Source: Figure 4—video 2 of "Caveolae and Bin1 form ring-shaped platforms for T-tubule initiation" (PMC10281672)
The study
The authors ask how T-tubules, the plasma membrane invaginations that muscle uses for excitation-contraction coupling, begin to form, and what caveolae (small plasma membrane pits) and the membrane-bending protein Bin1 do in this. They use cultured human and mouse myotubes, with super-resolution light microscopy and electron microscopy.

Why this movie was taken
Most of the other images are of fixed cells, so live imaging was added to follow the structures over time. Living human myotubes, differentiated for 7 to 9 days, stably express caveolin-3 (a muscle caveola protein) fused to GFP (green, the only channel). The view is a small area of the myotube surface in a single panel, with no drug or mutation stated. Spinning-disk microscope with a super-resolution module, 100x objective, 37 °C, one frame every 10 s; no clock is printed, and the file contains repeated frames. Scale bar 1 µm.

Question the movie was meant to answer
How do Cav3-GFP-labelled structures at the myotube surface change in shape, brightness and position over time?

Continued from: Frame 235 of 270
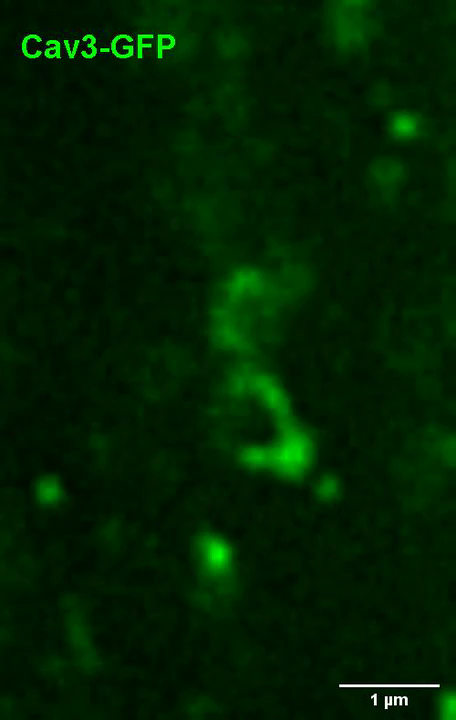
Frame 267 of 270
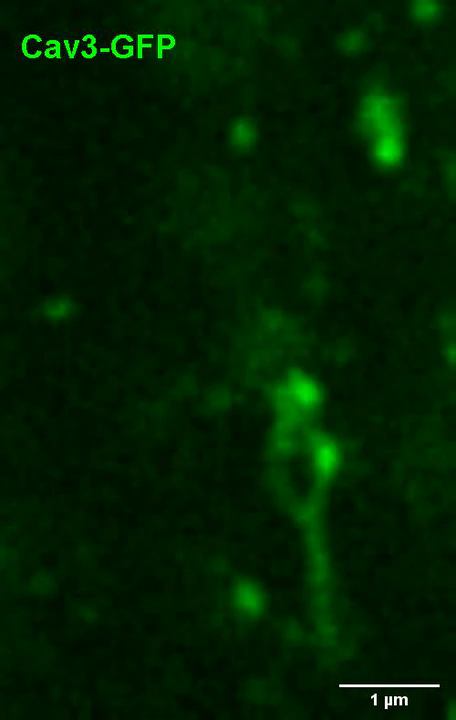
The myotube turns the large ring into a narrow loop carrying a long Cav3-labelled process, the clearest outgrowth of this movie. Both rims first return as closed loops sharing a wall, so the earlier fading was mostly tilt or lost focus, not disassembly. The large ring then flattens onto a crossbar of Cav3, and the neighbouring spot is no longer separate. Next it reopens as a long loop with a dense arm about 0.5 µm long at its far end, and one 10 s step later a process about 1.2 µm long stands there. The process persists, about 1.4 µm long in the last image. The neighbouring cluster moved far less than the tip during the main extension, but almost as far in the last step, so the final gain is uncertain.

The dense arm disperses, the loop's contour shrinks from about 2.4 to 2.0 µm, and total Cav3 does not rise. This favours drawing out existing rim membrane over new synthesis, though part of a pre-existing tube could have swung into focus. From other work, tubular extensions of such rings carry Bin1 (PMC10281668), which could stabilise this one; Bin1 and a lumen are not shown here. Cav3 along the process is weaker than in the clusters at the ring's side and bridge, but at least as strong as in the loop's thin wall, so the process is not specially depleted of Cav3. The smaller ring blurs into haze, its fate unclear.

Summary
Caveolin-3 marks caveolar membrane, which from other work forms rings with Bin1, a membrane-bending protein, from which T-tubules sprout (PMC10281668). Here the myotube maintains a ring about 1 µm wide, probably many caveolae around a membrane domain, linked to a dense patch that resolves into a second ring. Between frames 25 and 103 the large ring is repeatedly stretched and recoils (triangle at 67, circle at 73), as pliable membrane under intermittent pull would. Cav3 gathers into a rim knob by frame 121. A stalk links the knob to a nearby spot from 151, then comes and goes until 235. At 247–253 the ring flattens and reopens as a long loop, and from 259 it carries a process that reaches about 1.4 µm; it looks like a tubule, but no lumen is shown. Nearby spots mostly turn over. Each image fills six file frames, so the 45 images cover about 7.3 minutes, and several changes occur within one 10 s step.

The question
The movie answers this partly. Cav3 rings last for minutes while changing shape constantly: pointed at frame 1, round at 79, tapered at 91, and a narrow loop with a long process at 259–267. Brightness shifts locally, as to the rim knob at 121, best explained by clusters moving along the rim. The whole assembly also loses more than half its Cav3 signal after 67. Bleaching, seen as a slow background decline, probably explains part of this, and loss from focus or dispersal of the dense patch another part. The linked rings travel together, partly by drift, but also shift and deform independently of nearby spots (67, 103). Smaller spots commonly appear, move or disappear. One focal plane and one label cannot separate bending or tilt from gain or loss of Cav3, nor growth of the process from its entry into focus; a faint free process over 1 µm long shows in a single image at 79.

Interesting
1. The large ring stretches and springs back, sometimes within one step (67–73), while its contour stays near 2.6–2.8 µm. This could mean intermittent cytoskeletal pulling on a membrane reservoir. In the study's other Cav3 movie, a ring also narrows to a rod over 2 µm long and shortens again, so a long shape need not be permanent. Shape change: fairly sure; force source: guess. Test by imaging actin and microtubules, then acutely inhibiting actin, myosin or microtubule motors.

2. The rings stay linked for most of the movie by a bridge that lengthens and shortens, so neighbouring platforms might join into a network. Association: fairly sure; membrane continuity: unsure, and the smaller ring's final state is unclear. Test with photobleaching across the bridge, an extracellular membrane dye and correlative electron microscopy.

3. The final process appears as the loop's contour shrinks and a dense arm disperses, with no rise in total Cav3, and carries at least as much Cav3 as the loop's thin wall. The rim itself might therefore be drawn out into the tubule. In the study's Bin1 movie a ring extends a Bin1-labelled tubule over a few 10 s steps, so both proteins may line it. Low confidence, since tilt changes brightness. Test with fast volumetric imaging of Cav3 and Bin1 plus a membrane marker, comparing Bin1-depleted cells.

